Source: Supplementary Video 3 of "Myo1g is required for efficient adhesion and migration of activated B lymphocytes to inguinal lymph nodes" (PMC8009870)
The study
The authors compare B lymphocytes from wild-type mice and mice lacking Myo1g, a class I myosin that binds actin filaments and the plasma membrane, in migration assays in vivo and in vitro.

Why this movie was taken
It is the confined-migration assay. Spleen B cells activated for 48 h with LPS + IL-4 were loaded into one chamber of a Fibronectin-treated PDMS device, and the chemokine CXCL13 was applied on the opposite side. Microchannels 150 µm long, 15 µm high and 5, 10 or 15 µm wide join the two chambers; the supplement describes a 10 µm channel. Greyscale images, 10x objective, no fluorescent marker described. Single panel; a red arrowhead marks one cell. The methods give one image every 20 s; the printed clock runs from 0 to 280 sec. No scale bar.

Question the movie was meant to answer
How does an activated B cell behave inside a narrow channel under a CXCL13 gradient, including its position, speed and contact with the walls?

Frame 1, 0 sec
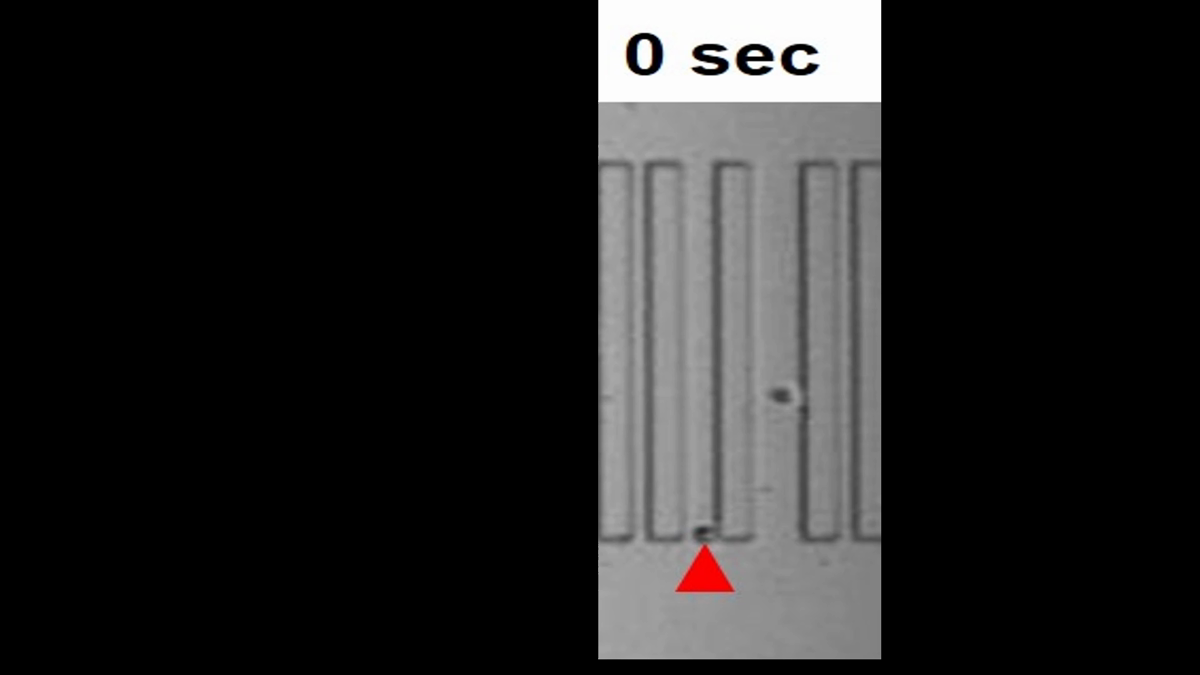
Activated B cells crawl by polarizing: CXCL13 binds the receptor CXCR5, and its G-protein signalling biases actin assembly toward the source, while myosin II contracts the rear. In confinement, lymphocytes can gain traction from integrin adhesion, here potentially to fibronectin, or from friction and pressure against the walls. Myo1g links cortical actin to the plasma membrane, so it could influence membrane tension, protrusion and wall contact. The assay asks how such a cell, in this presumably wild-type example, positions itself and advances when a channel limits its path and CXCL13 lies on the opposite side.

At time zero, the marked B cell sits at the mouth of an intermediate-width channel, probably the 10 µm one, with its compact body against one side wall. It has not visibly stretched across the channel or formed a resolvable leading edge, although 10x transmitted-light contrast could miss thin protrusions. Nearly the whole channel lies ahead, and the gradient presumably rises toward its far end. A second cell, probably also a B cell, already occupies the wider neighbouring channel, nearer one wall. A single frame cannot show whether either cell is moving, adhering or merely resting, nor whether the marked cell has sensed CXCL13.

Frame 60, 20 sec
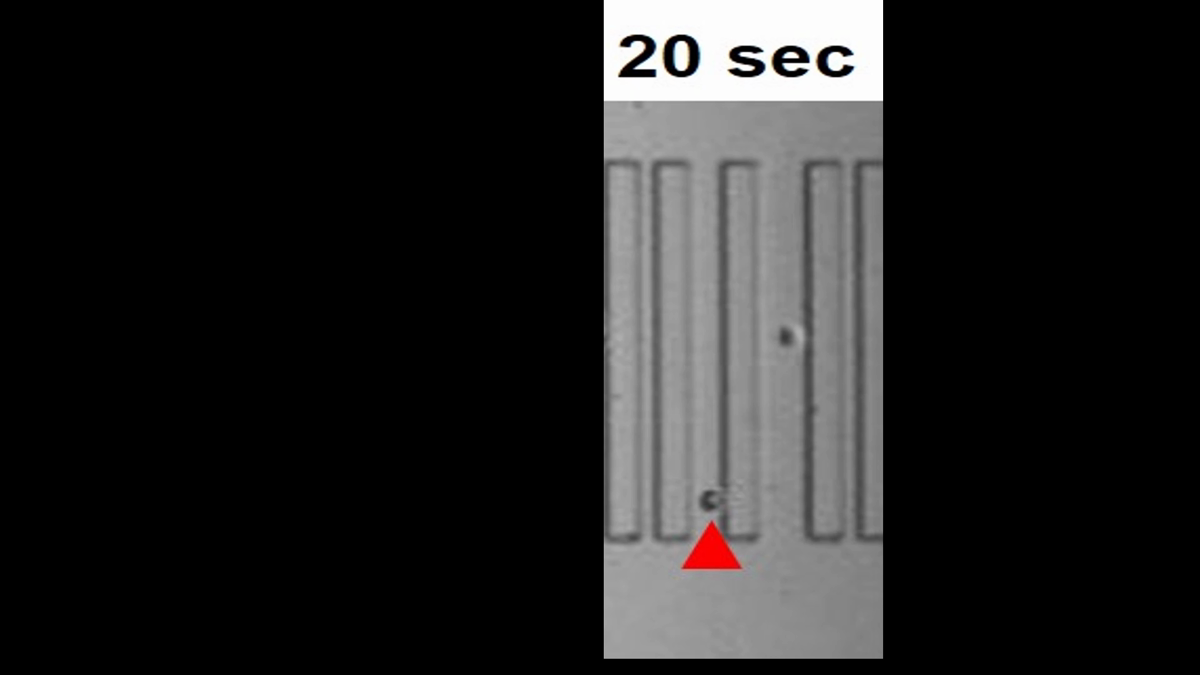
The marked B cell has entered the channel and is now travelling toward the opposite chamber, the presumed CXCL13 side. It advanced roughly 13 µm in 20 s, scaled to the 150 µm channel, or about 40 µm/min. Its body is still compact and rounded, nearer the same side wall and not visibly spanning the channel, so there is no sign of a stretched cell wedged between both walls.

The second cell moved the same way by about 24 µm, nearly twice as far, and looks slightly rounder. Shared direction fits CXCR5-guided crawling, with actin pushing the front and myosin II contracting the rear. However, lymphocytes in other settings usually crawl at about 5–20 µm/min. These speeds, the round shapes and the faster transit in the wider channel also fit fluid flow carrying loosely attached cells. Flow could add to active migration, and one interval cannot separate them; pauses, turns or shape changes would help.

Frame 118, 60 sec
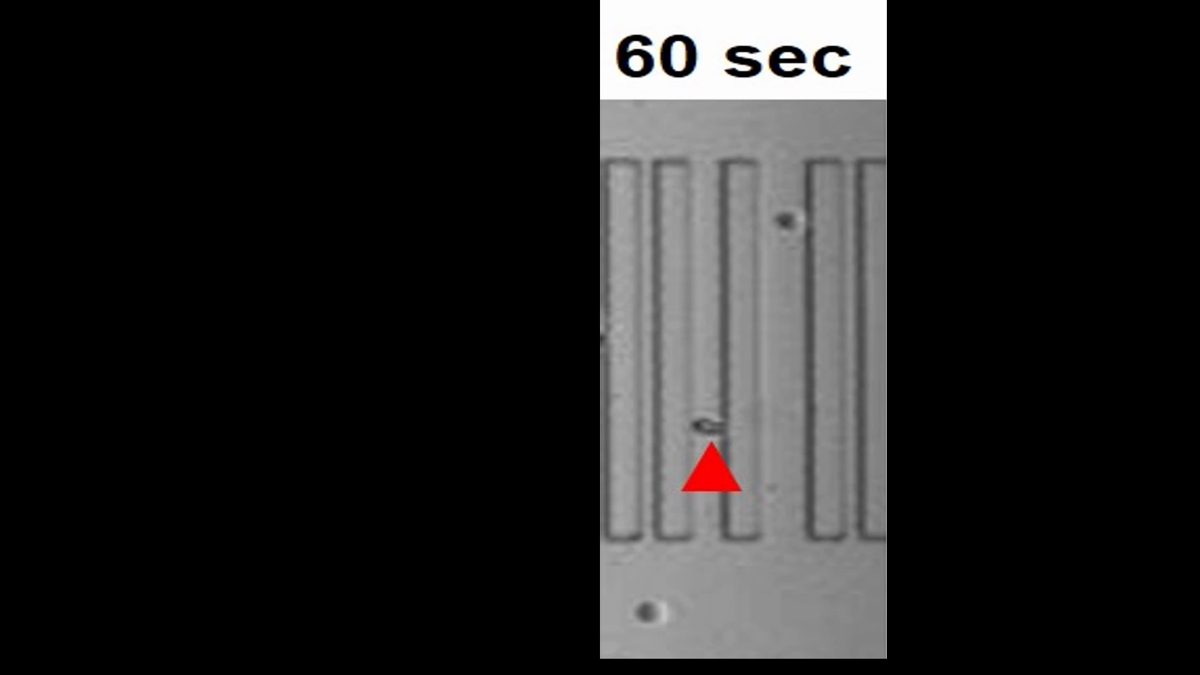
The marked B cell is now deforming as it travels, changing from a compact body to an oblique one at 40 s and then to a flattened one lying across the channel at 60 s, apparently reaching or nearly reaching both walls. This could be a lateral protrusion driven by cortical actin, probing or bracing against fibronectin-coated walls. An asymmetric cell turning as it is carried could look similar, and 10x contrast does not show adhesion.

The cell keeps its pace, with steps of about 15 and 13 µm per 20 s (roughly 40–45 µm/min), so any wall contact is not holding it back. The cell in the wider channel also keeps going, at about 65–70 µm/min, still rounded. Such steady speeds without pauses favour some contribution from flow. A third, round cell has appeared in the loading chamber and moves sideways, slightly away from the channels, so not every cell is heading toward the presumed CXCL13 source. The shape change argues against purely passive transport, but does not exclude it.

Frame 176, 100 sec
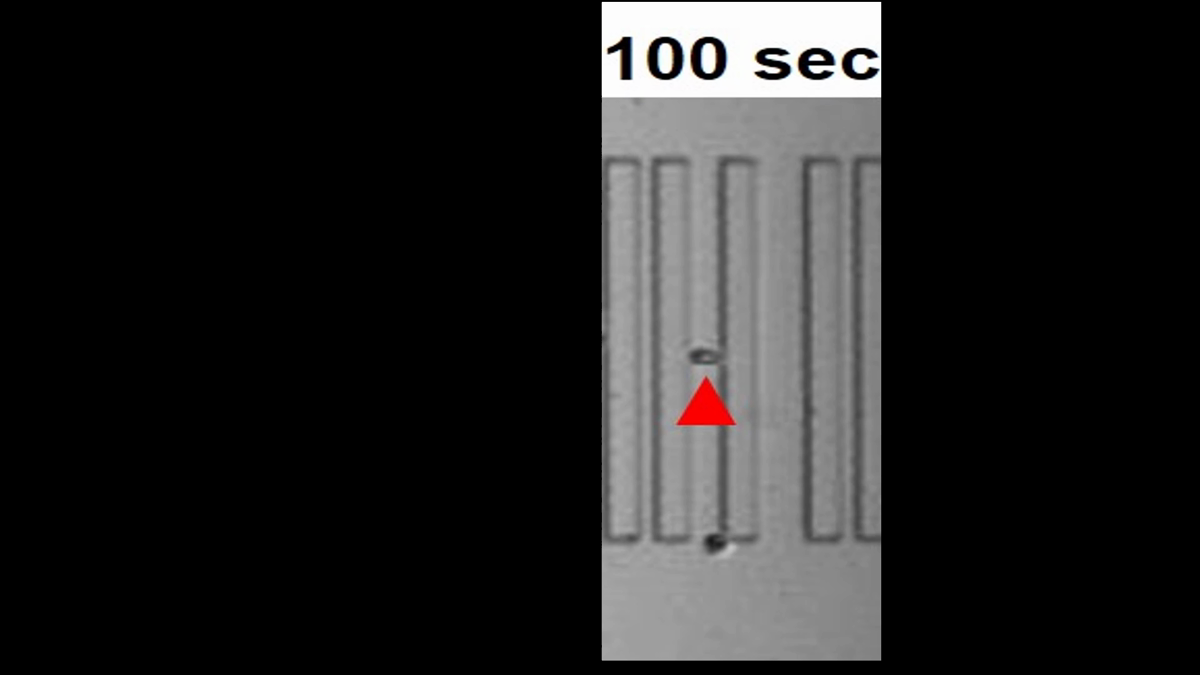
The marked B cell keeps advancing through mid-channel without a pause, covering about 14 µm in each 20 s interval (roughly 41 µm/min). It tilts and looks more compact at 80 s, then becomes a broad oval across the channel at 100 s, reaching or nearly reaching both walls. Repeated cortical remodelling, with actin pushing sideways and relaxing, could do this, but so could a flattened cell turning as it is carried. The unchanged speed suggests that any wall contact is weak or short-lived.

The cell in the wider channel leaves it by 80 s, moving at about 80 µm/min, and is out of view by 100 s. Such rapid transit strengthens the case for flow, although CXCR5-guided crawling could contribute.

The loading-chamber cell is gone by 80 s, and a cell sits at the marked channel's entrance corner at 100 s. Whether it is the same cell is unclear; it was probably swept in or settled from above focus, since crawling there unseen would be implausibly fast.

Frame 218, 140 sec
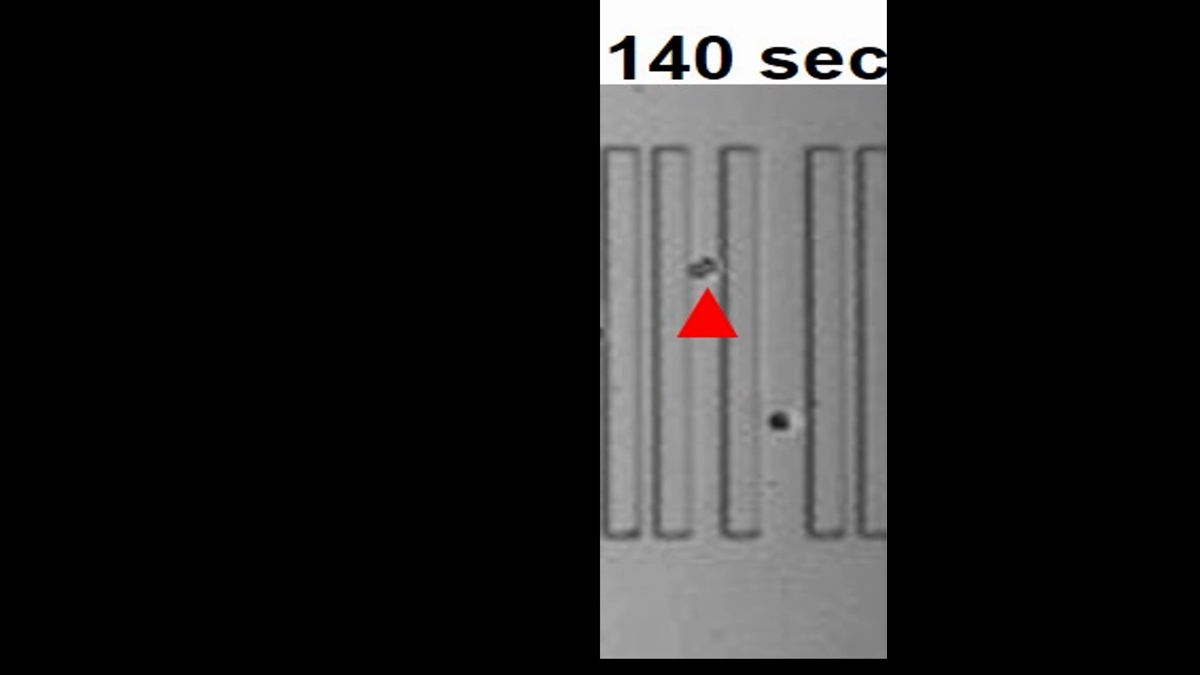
The marked B cell keeps rotating or remodelling while its forward pace barely changes. At 120 s it lies flattened across the channel, tapered toward one wall and reaching or nearly reaching the other. By 140 s it is oblique and apparently two-lobed, yet about as elongated as before. A body that changes its angle but keeps its proportions fits an irregular cell turning as it is carried; actin-driven reshaping of the cortex could look similar, but there is no clear contraction. The cell covers about 15–16 µm per 20 s (45–48 µm/min) and is now roughly 70% of the way through, so any wall contact is still not slowing it.

The cell at the entrance corner has gone, and a round cell is inside the wider channel at 120 s. If it is the same cell, it passed around the divider at about 100 µm/min, too fast for ordinary crawling. It then advances at about 70 µm/min, much like the earlier cell there. Speed that tracks the channel, with little shape change, strengthens the case for flow, since wider channels resist flow less; CXCR5-guided motility may still contribute.

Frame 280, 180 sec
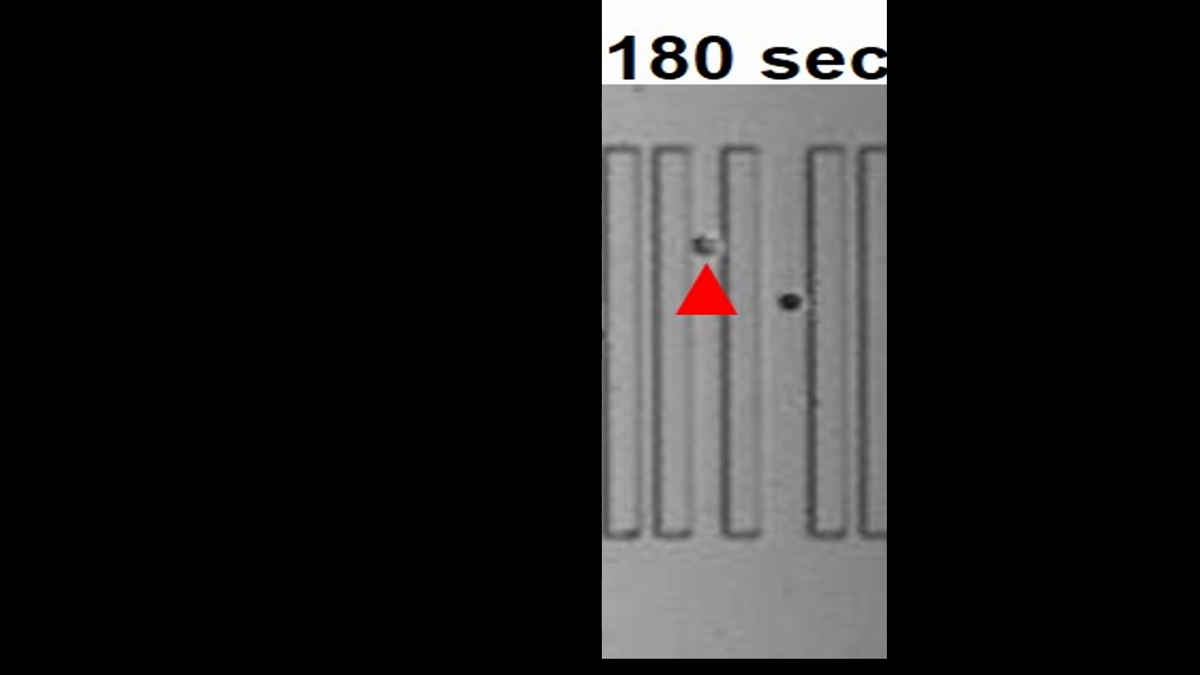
The marked B cell is losing its steady pace. It advances only about 7–8 µm from 140 to 160 s, then about 2 µm by 180 s, dropping from about 22 to about 5 µm/min and stopping short of the last quarter of the channel. Its elongated, two-lobed body rounds up by 160 s, as the slowing begins, and its outline is uneven at 180 s, with no clear leading edge.

The cell in the wider channel still advances at about 78, then 61 µm/min, drifting slightly toward one wall. The earlier cell there varied just as much, so this gives no sign that flow is weakening across the device. The braking is therefore local to the marked cell or its channel. The cell has probably gained grip or friction, perhaps through integrins on fibronectin or cortical pressure on the walls, although contact is not resolved; a partial blockage of this one channel would also slow it. Rounding as it slows could mean cortical contraction, or simply that the cell has turned to show another face. Its latest speed is within the range of lymphocyte crawling, but active migration would need renewed, polarized advance.

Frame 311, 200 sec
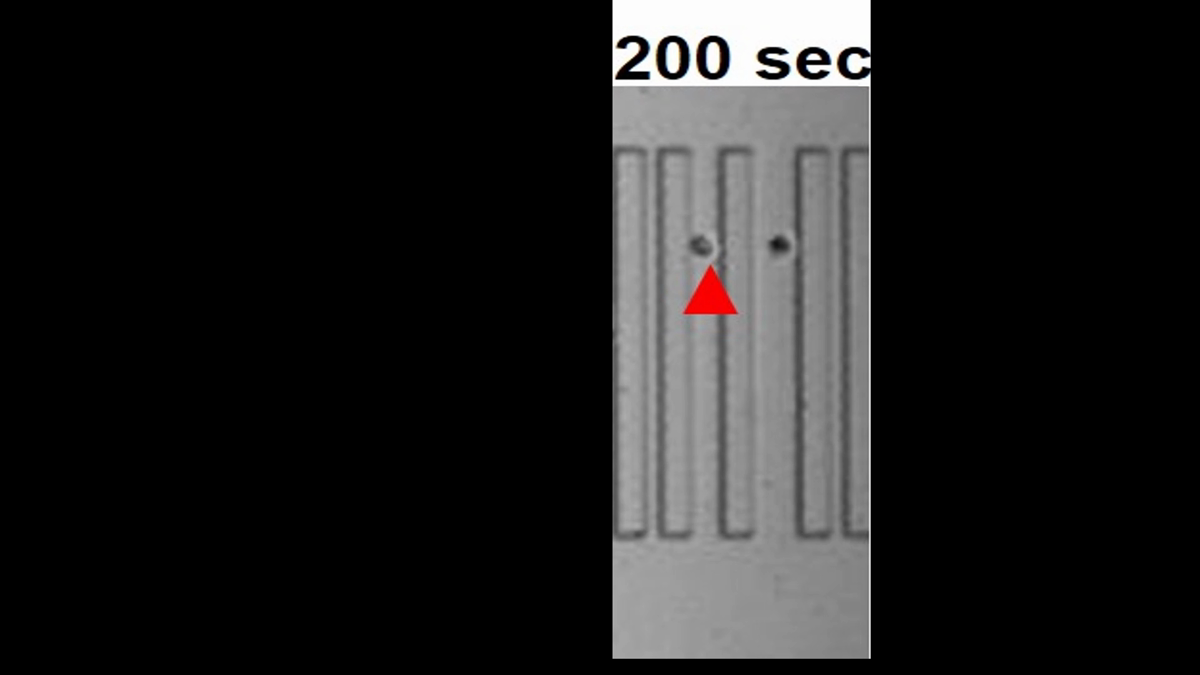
The marked B cell has now stopped: it makes no measurable advance over these 20 s and stays about three-quarters of the way through its channel. Its body is compact and rounded, with its denser part nearer one side wall and no resolvable leading edge or trailing rear, so the cell is arrested rather than crawling slowly toward the presumed CXCL13 side. Its width is close to that of the channel, so it could be touching one wall or both.

The cell in the wider channel meanwhile covers about 22 µm (roughly 68 µm/min), drawing level while staying round. That sustained speed beside a stationary neighbour points to a local hold on the marked cell. Integrins engaging fibronectin on a wall, floor or ceiling could provide it, as could simple friction or a snag; a drop in flow confined to this channel would look similar. Adhesion may precede polarization and true crawling, but the cell shows neither yet.

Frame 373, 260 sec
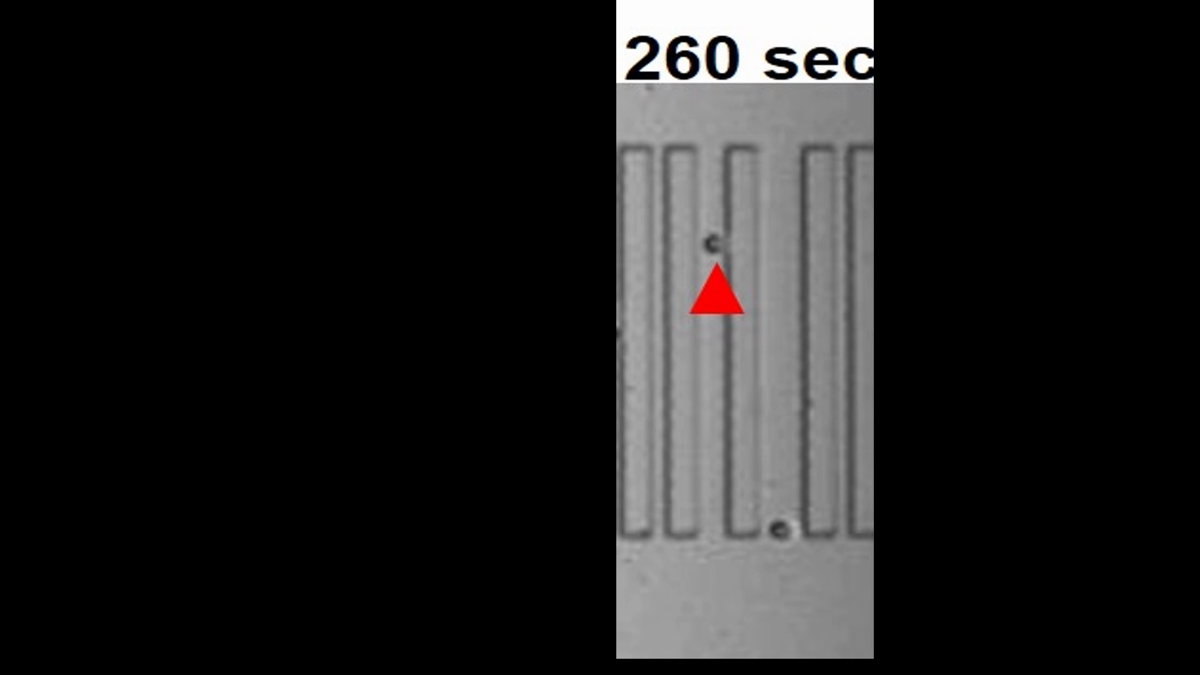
The marked B cell stays held about three-quarters of the way along its channel, with no measurable advance in 60 s. Its body moves sideways by only about 1–2 µm, toward the middle of the channel, by 240 s and looks slightly smaller and rounder at 260 s, with no resolvable leading edge. These changes are close to what the images can resolve. Loose integrin tethering to fibronectin, cortical rounding by myosin II or a pivot around a snag could explain them; CXCL13-directed crawling is not visible.

The cell in the wider channel keeps a round to slightly oval outline and advances about 25 µm to the next picture. The clock jumps from 200 to 240 s with no 220 s view. Taken literally, the cell slowed to about 38 µm/min, then needed well over 100 µm/min to be out of view by 260 s unless it left focus. If that picture was really taken at 220 s, it moved at about 75 µm/min and left at an ordinary pace, which is simpler; a change in flow is therefore not established. Another round cell, presumably also a B cell, has by 260 s appeared at that channel's entrance. Continued traffic beside an arrested cell still favours transport by flow, with a local hold on the marked cell.

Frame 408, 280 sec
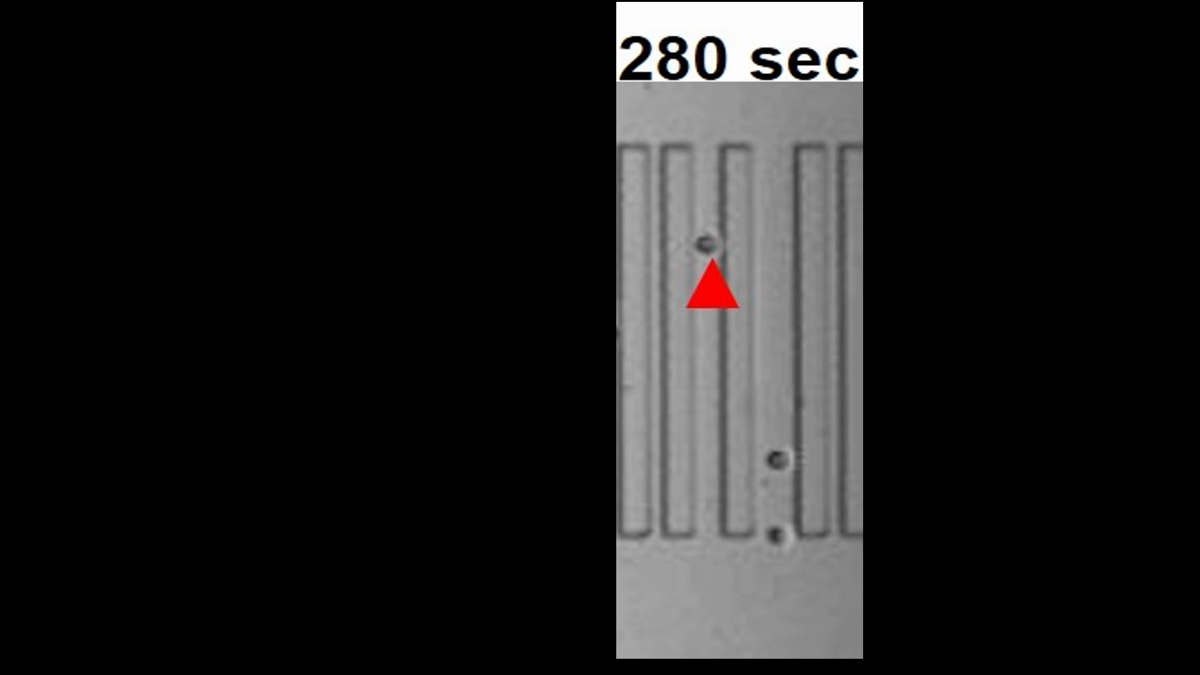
The marked B cell ends the movie still held about three-quarters of the way along its channel, with no measurable advance for about 100 s. Its body looks slightly broader than at 260 s, but this only returns it to its size at 200–240 s, so it is not evidence of spreading on fibronectin; a small pivot or focus change is enough. It has not clearly moved toward either wall and shows no resolvable leading edge or trailing rear. The hold may be integrin adhesion but is not shown to be.

In the wider channel, the cell at the entrance most simply advanced about 27 µm (roughly 80 µm/min), staying round, while another cell took its place. That matches the fastest earlier transits, so the drive that carries cells through that channel persists while the marked cell stays put.

Overall, the marked cell shows fast, probably flow-assisted transit followed by local arrest. CXCL13-guided crawling remains possible but undemonstrated, and one cell cannot reveal what Myo1g contributes.

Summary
Activated B cells sense CXCL13 through CXCR5, which can bias actin growth toward the source while myosin II contracts the rear; integrins or wall friction can supply grip. Myo1g couples cortical actin to the membrane.

The marked cell, presumably wild-type, entered the probable 10 µm channel between 0 and 20 s and travelled toward the presumed CXCL13 side at about 40–48 µm/min until 140 s. On the way it changed from compact to flattened across the channel (60 s), broad (100 s) and oblique and two-lobed (140 s), through tumbling or cortical remodelling. It slowed and rounded by 160 s, and stayed arrested about three-quarters of the way along from 180 to 280 s, shifting sideways by no more than 1–2 µm.

Cells in the wider channel mostly passed at 60–80 µm/min and stayed largely round. Such speeds exceed usual lymphocyte crawling, for example about 8 µm/min for B cells in follicles [PMC9627044], so flow probably carried the cells, and a local hold, perhaps adhesion, stopped the marked one. Guided crawling was not demonstrated.

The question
The movie answers this partly. Position and speed are clear, given the nominal 150 µm channel length: the cell starts at the entrance (0 s), covers roughly 70% of the channel by 140 s, and makes almost no headway from 180 to 280 s. Wall contact is only suggested. The cell is nearly as wide as its channel and appears to reach or nearly reach both walls from 60 to 120 s; later its denser part lies slightly off-centre, but image shading makes gaps of 1–2 µm unreliable. Contact with floor or ceiling cannot be seen. The response to CXCL13 is not resolved: direction fits attraction, but flow fits too, and no leading edge appears. The clock also skips 220 s, so speeds after 200 s in the wider channel are uncertain. Genotype effects need many cells: in the matching movie, presumably Myo1g-/-, one marked cell crosses a middle-width channel at about 80–100 µm/min, which flow differences between runs could explain.

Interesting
First, speed tracks channel width. Cells in the wider channel averaged about 70 µm/min and the marked cell, before slowing, about 43, a ratio near 1.6. One shared pressure difference across nominal 15 and 10 µm channels, each 15 µm high, would give mean fluid speeds differing by almost the same factor. I am fairly confident that flow contributes, although cells this large disturb it and few were seen. Tracer beads, or equalised chamber pressures without CXCL13, would test it.

Second, the marked cell stops while a neighbour keeps moving (180–200 s). The matching movie shows the same kind of contrast: cells in the narrower and wider channels stay fixed for 160 s while the marked cell passes between them. Local holds therefore occur in both movies. Chemokine-triggered integrin adhesion is possible; elsewhere, CXCR5 signalling is linked to B-cell binding of ICAM-1 and VCAM-1 [PMC9872328]. A snag or locally blocked flow could look the same, so confidence is low. Integrin-blocking antibodies, uncoated channels and interference reflection imaging of floor contact would help.

Third, the cell is most elongated during fast transit (about 1.6–1.8 times longer than wide from 60 to 140 s) and rounder once held (about 1.1–1.3), the reverse of what spreading, crawling cells usually show. This suggests tumbling of an irregular cell, though active protrusion remains possible; confidence is low to moderate. Faster, high-magnification imaging of labelled actin, with and without latrunculin, could separate rotation from remodelling.

